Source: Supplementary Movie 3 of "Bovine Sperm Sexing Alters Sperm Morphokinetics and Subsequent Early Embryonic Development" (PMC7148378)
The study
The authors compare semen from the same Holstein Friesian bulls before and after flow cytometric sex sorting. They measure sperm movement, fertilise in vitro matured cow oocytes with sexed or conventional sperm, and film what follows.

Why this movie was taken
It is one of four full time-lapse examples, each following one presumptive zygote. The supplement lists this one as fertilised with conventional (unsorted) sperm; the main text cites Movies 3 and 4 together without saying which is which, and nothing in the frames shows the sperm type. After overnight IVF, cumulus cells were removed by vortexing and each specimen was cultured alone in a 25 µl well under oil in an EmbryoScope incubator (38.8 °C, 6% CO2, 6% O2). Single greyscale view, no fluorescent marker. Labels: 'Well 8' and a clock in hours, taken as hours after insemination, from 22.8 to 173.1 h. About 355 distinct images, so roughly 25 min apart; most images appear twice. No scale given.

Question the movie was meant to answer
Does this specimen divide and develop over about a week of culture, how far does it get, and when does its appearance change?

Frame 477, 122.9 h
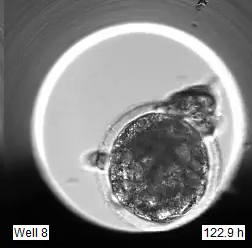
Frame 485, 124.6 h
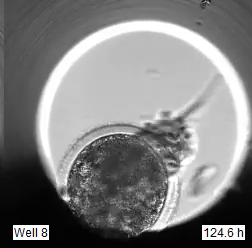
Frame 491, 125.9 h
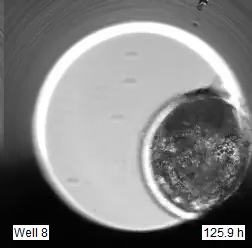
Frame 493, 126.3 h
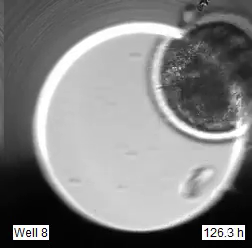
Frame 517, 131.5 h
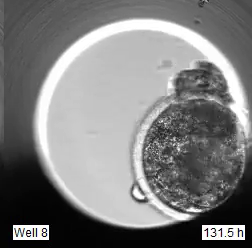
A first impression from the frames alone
Attached cumulus-like cells may tether the embryo and haul it up the well wall. Seen: a short link to the wall (122.9 h) becomes a long thin strand (124.6 h), then a stub (125.9 h). One image later (126.3 h) the embryo lies across the rim at the same place. The embryo therefore moves out and back along one line set by a fixed anchor. Known: cumulus and granulosa cells adhere to substrates and contract by actomyosin. Inference: a few leftover somatic cells could generate enough force to move a whole embryo. I know of no description of this, and it would matter for single-embryo time-lapse and for how strongly embryos are denuded. Slack caused by fluid or tray motion remains the main rival.

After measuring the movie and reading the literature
Leftover follicle-like cells may tether an embryo
In one incompletely cleaned cow embryo, a clump of attached cells stayed joined to one spot at the well edge by a strand that lengthened for about two hours and then shortened as the embryo moved back across that edge; it was seen once, and whether the strand did the pulling is untested.

What cannot be settled comes first. No movie here has a myosin inhibitor, a cut strand, fast imaging or neighbouring wells, so whether the strand pulls is untested. One test that could be run, whether successive steps keep their direction, came out positive only at 49-72.6 h and not in the window that holds the strand.

The strand itself is real. As this cow embryo, carrying a clump of cumulus-like cells, slides from upper right to lower left, a strand is drawn out between clump and rim. It lengthens from about 20 to 65 px between 122.9 and 124.6 h, shortens to 42 px by 125.5 h and is a stub at 125.9 h; in the next image the embryo lies across the rim. In 7 of 7 fitted images the line meets the rim at azimuth 32-36 degrees. It is nearly straight while shortening, which argues against an embryo drifting back on a slack line, with 25-minute gaps as the caveat. The first reader's 'one line' is wrong: the embryo swings sideways, then up.

Does the strand haul? The embryo lay across the upper rim about four times, and only one visit followed a visible long strand. So a tether is not needed for the embryo to reach the rim, and other attached cells beneath or beside it may do the work. On the outward leg a cell on the left leads and is out of view when the embryo swings back, so recoil after a lost grip is also possible. I put active shortening of this strand at about even odds.

The wider idea, that attached cells make this embryo mobile, stands better. Three near-clean specimens shift by 0.2-0.5 px per image before 140 h; this embryo shifts by 2.7-9.3 px from 48 to 140 h, after near-stillness while its attached cells were few and round. A loose floor cell spreads into a spindle, compacts and moves. But this is one embryo against three, perhaps from other dishes, and the cells carry no marker.

The source paper mentions vortexing off cumulus and uses the movie as a blastocyst example. Figs 2-5 and the supplement do not show the tether. The nearest opened work is amoebae carrying beads, with cumulus cells known to migrate and adhere. What is left as new is one filmed instance in one embryo: a modest case of a known behaviour and a practical caution about incomplete cumulus removal.

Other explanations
1. Other attached cells, under or beside the embryo, do the work and the strand only trails and retracts. For: about 3 of 4 upper-rim visits had no long strand beforehand. Against: the return is towards the strand's rim site. About 30%; still cell-driven, but it removes the tether as motor.
2. Passive tether, with fluid, tray motion or gravity moving the embryo. For: one specimen, 25 min gaps, unknown wall slope, no neighbouring wells, no significant persistence at 119-140 h. Against: three near-clean specimens scarcely move, though perhaps in other dishes; strand straight while shortening; persistence at 49-72.6 h. About 25% for the return; gravity may drive the outward leg.
3. Elastic recoil after a left grip fails. For: slow out, faster back, left cell out of view. Against: the return spans three images and passes the visible rim. Not separable from contraction here; overlaps with the main reading.
4. Acellular matrix strand. For: no nucleus or marker resolved. Against: arises from a cell clump, triples in length, then shortens. About 15% for its material.
5. Stage shift, splice or compression. Against: positions are relative to the well, and the strand persists over consecutive distinct images. Under 2%.
6. The embryo propels itself. Against: intact zona; Movie 4's embryo stays put. Under 3%.

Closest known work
Nearest: PMC6364505 (opened): motile Dictyostelium cells stick to and carry beads over surfaces, and larger objects need many cells. Same: adherent cells moving an inert load. Differs: amoebae and beads.
PMC11473928 (opened): rat cumulus cells migrate through pores and adhere to glass. Same: cumulus is migratory and adhesive. Differs: single cells counted; no embryo displacement in passages read.
PMC3348877 (opened): bovine time-lapse in sloped microwells, zygotes completely denuded; no tether in passages read.
PMC10414680 (opened): bovine time-lapse, pipette-denuded; nothing on movement in passages found.
PMC13419792 (abstract only): cumulus migration in ovulation.
Left as new: one filmed instance of a strand from zona-attached cells to a culture-well wall, with displacement of a whole embryo. Ten searches of open-access titles and abstracts found no such report; informal knowledge among embryologists is likely.

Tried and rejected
Texture segmentation and circle matching for tracking failed at the rim and in some interior frames. Another tracking script returned no output. Mask mobility is kept only before 140 h; its masks see only the part inside the well, so steps at the rim are approximate, and its 30-31 h peak in Movie 3 coincides with first cleavage. The rim-occlusion detector had false episodes on the dim lower rim. Persistence was significant in 1 of 3 windows, not the one with the strand. Line fit at 125.9 h failed. 'One line out and back' rejected; 'repeated hauling by the tether' rejected, since the strand was seen in only 1 of about 4 rim visits. Force not estimated.

